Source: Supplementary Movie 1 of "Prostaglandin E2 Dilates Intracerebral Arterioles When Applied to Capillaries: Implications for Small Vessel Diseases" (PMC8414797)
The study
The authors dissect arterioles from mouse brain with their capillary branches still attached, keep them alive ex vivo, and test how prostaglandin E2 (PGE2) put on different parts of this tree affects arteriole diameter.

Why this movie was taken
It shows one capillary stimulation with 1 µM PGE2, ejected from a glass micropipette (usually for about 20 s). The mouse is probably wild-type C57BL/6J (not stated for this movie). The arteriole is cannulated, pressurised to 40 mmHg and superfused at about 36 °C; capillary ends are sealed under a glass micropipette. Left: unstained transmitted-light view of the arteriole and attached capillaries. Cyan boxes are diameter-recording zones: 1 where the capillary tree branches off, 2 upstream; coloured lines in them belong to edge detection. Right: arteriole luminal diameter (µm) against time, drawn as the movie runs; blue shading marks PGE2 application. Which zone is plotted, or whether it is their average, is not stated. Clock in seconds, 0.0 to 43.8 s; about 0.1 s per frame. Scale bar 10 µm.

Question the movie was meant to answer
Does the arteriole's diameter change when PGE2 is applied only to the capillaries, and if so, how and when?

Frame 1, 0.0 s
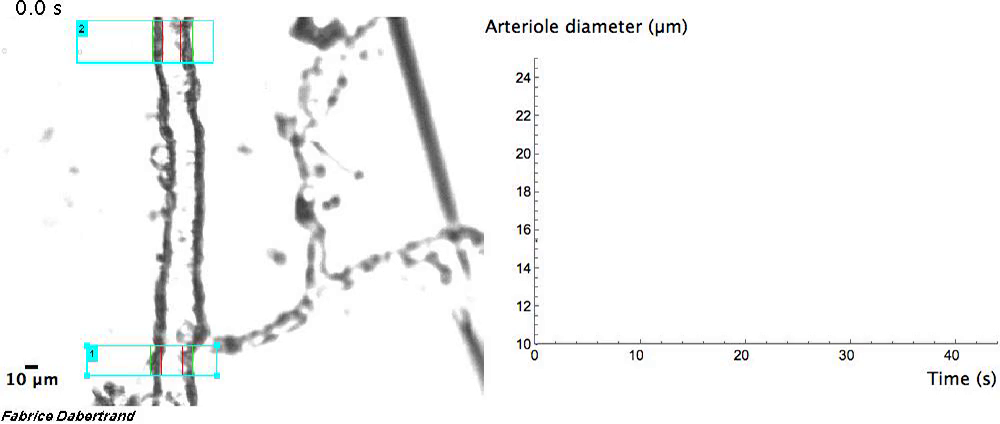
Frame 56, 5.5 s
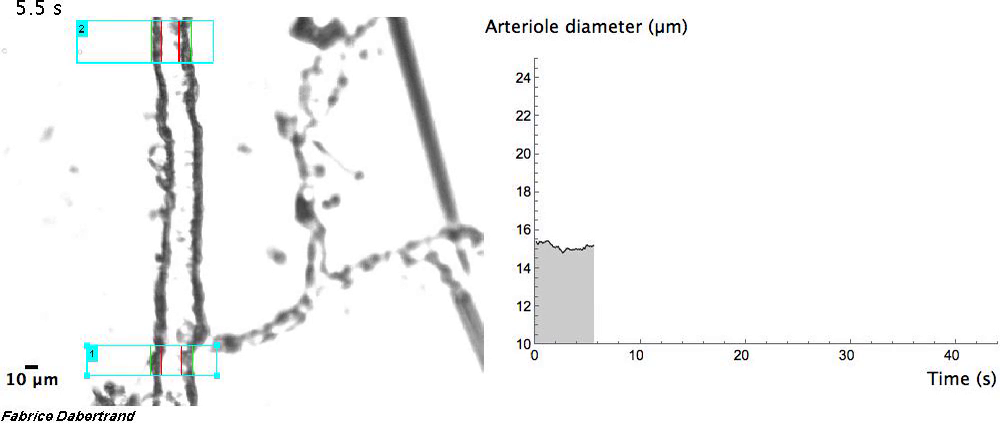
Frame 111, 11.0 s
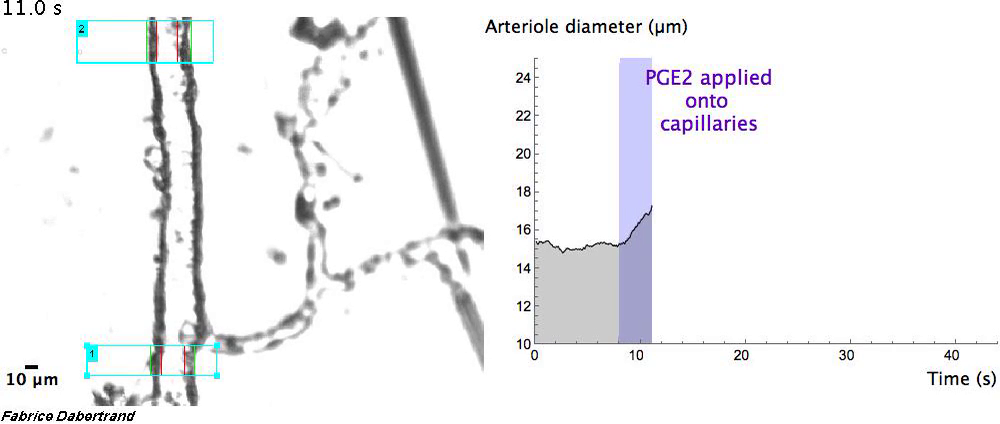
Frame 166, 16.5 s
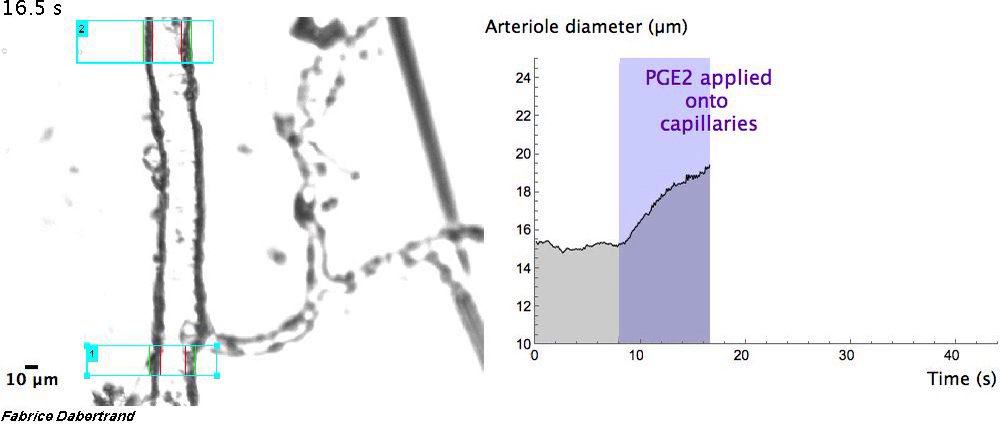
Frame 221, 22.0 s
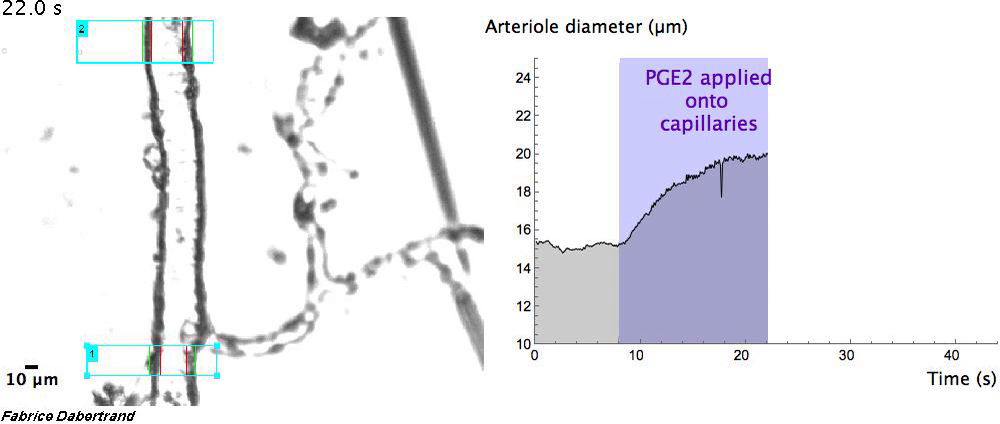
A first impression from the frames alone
Sub-second, near-simultaneous onset across the tree. Seen: the trace turns upward within about a second of the shading, and the upstream lumen and first capillary segment start to open at nearly the same moment, although the pipette is nearly 200 µm from the arteriole. Established: diffusion over that distance takes many seconds, whereas electrical spread through coupled endothelium is fast. Inference: a conducted hyperpolarisation fits. The delay is also short for receptor binding, G-protein signalling, channel opening and muscle relaxation in series, and slow G-protein/PIP2 control of Kir2.1 is usually described over longer times. It therefore limits which receptor-to-channel link could work, or points to a jet-evoked signal.

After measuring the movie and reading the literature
Fast vessel widening, but drug started earlier
In this one recording the small brain artery starts widening along most of its length at once, but a capillary loop is pushed aside about one second before the blue shading, so the true delay is probably about 1.2 to 1.5 seconds rather than a fraction of a second.

First, what could not be tested: there is no valve record, dye, voltage image, or vehicle or potassium puff on this tree. Everything below comes from one pulse in one preparation.

When PGE2 is puffed onto the capillary ends, most of the visible arteriole starts to widen together. By single band, 15 of 18 hinges fall at 7.7-8.3 s and 3 of 18 at 8.8-9.3 s. Pooled thirds start at 8.0, 8.1 and 8.1 s and reach 10% together at 8.6 s. The late bands mostly lie where a cell overlies the wall or at the branch. The 5 first-segment capillary sections change at 8.1-8.8 s, but 5 more distal ones pass the same threshold only at 9.1-11.5 s. So "across the tree" is too wide; arteriole and first segment is what was seen. Drift and repeated frames are excluded.

The sub-second delay probably does not hold. The shading starts at 8.0 s and the first run above 4 SD at 8.4 s. But one capillary loop near the ejecting pipette is pushed aside at frame 70 (6.9 s) and released at frame 253 (25.2 s). The release matches the end of the shading. The inference is that ejection began at about 6.9 s and the shading was drawn about 1.1 s late, giving a delay of about 1.2-1.5 s. It rests on one loop, partly clipped by the image edge.

The arteriole neither moves nor widens at 6.9 s, which argues against a simple pressure artefact. EP1 block abolishes the response, and aCSF puffs had no effect in a similar preparation. Leak after the pipette reached the capillary end at about 3-4 s remains possible.

A conducted electrical signal is the best reading of aligned onset. The authors and Thakore et al. already propose it: slow spread in capillaries, fast conduction from the transitional segment. The reader's further argument, that the delay is too short for a G-protein chain, loses its basis.

The paper's mean onset is 5.27 ± 1.35 s for PGE2 and 1.7 ± 0.4 s for potassium, and its example traces look slower. Movie 3 does not settle it: about 1.2 and 4.0 s under an assumed frame rate. This movie is therefore at the fast end; variation, leak or a fast route cannot be told apart from one pulse. The useful outcome is a caution: do not read latencies from the shading in this movie.

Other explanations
1. Shading correct, true latency 0.1-0.4 s (about 10%). For: the shading as drawn. Against: the displacement at 6.9 s; a latency far below the paper's means for potassium (1.7 s) and PGE2 (5.27 s).

2. Jet pressure or a mechanically evoked signal (about 8%). For: faster than the paper's PGE2 mean; no ex vivo vehicle movie. Against: the arteriole does not move or widen at 6.9 s; EP1 block abolishes the response; aCSF puffs had no effect in a similar preparation (PMC7935492) or in vivo here.

3. Leak once the pipette reached the capillary end at about 3-4 s (about 12%). For; onset about 5 s after contact would match the 5.27 s mean. Against: onset follows the 6.9 s push closely, and width falls again after ejection ends. Priming by leak is not excluded.

4. Diffusion or bulk flow of PGE2 to the arteriole (under 3%). Against: aligned onset; direct PGE2 constricts the arteriole in this paper.

5. Drift or focus change (under 2%). Against: static objects do not move at onset.

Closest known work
Nearest: PMC7935492 (passages opened; Thakore et al. 2021). Same kind of preparation; slow capillary signal, then fast conduction from the transitional segment; potassium faster than TRPA1 agonists; aCSF and dye controls. Differs: agonist, and velocity is computed from stimulus-to-dilation delay.

PMC8414797 (opened, the source): same experiment; mean onset and two-zone amplitude, no point-by-point onset, no jet timing.

PMC9225307 (passages opened): the preparation and potassium responses; no PGE2 latency found.

Longden et al. 2017 is cited by the first two; not found in the searches and not opened.

Left as new: only the timing note that the loop displacement precedes the shading by 1.1 s in this movie.

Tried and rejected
Jet push of the arteriole: nothing moves there at 6.9 s. A leftward shift of the arteriole (about 1.5-2 px pooled, up to 3.6 px in one band) starts at about 8.3 s while debris stays put; it goes with dilation, cause unproven.

Results against my reading or not used: 9 of 18 straight-line hinges fall at 7.7-7.9 s, before the shading. The response decelerates, which pulls a straight hinge early; quadratic fits and threshold runs give 8.0-8.4 s, so I do not claim widening before the shading. Four of 18 bands are late. Some capillary measures give hinges or 10% times before 8 s (T2 profile, x=385, x=410) and others after 9 s. Movie 3 shows an early small change by one index in both recordings, and its capillary indices are dominated by jitter. Overlay edge lines step by about 2 px, too coarse for timing.

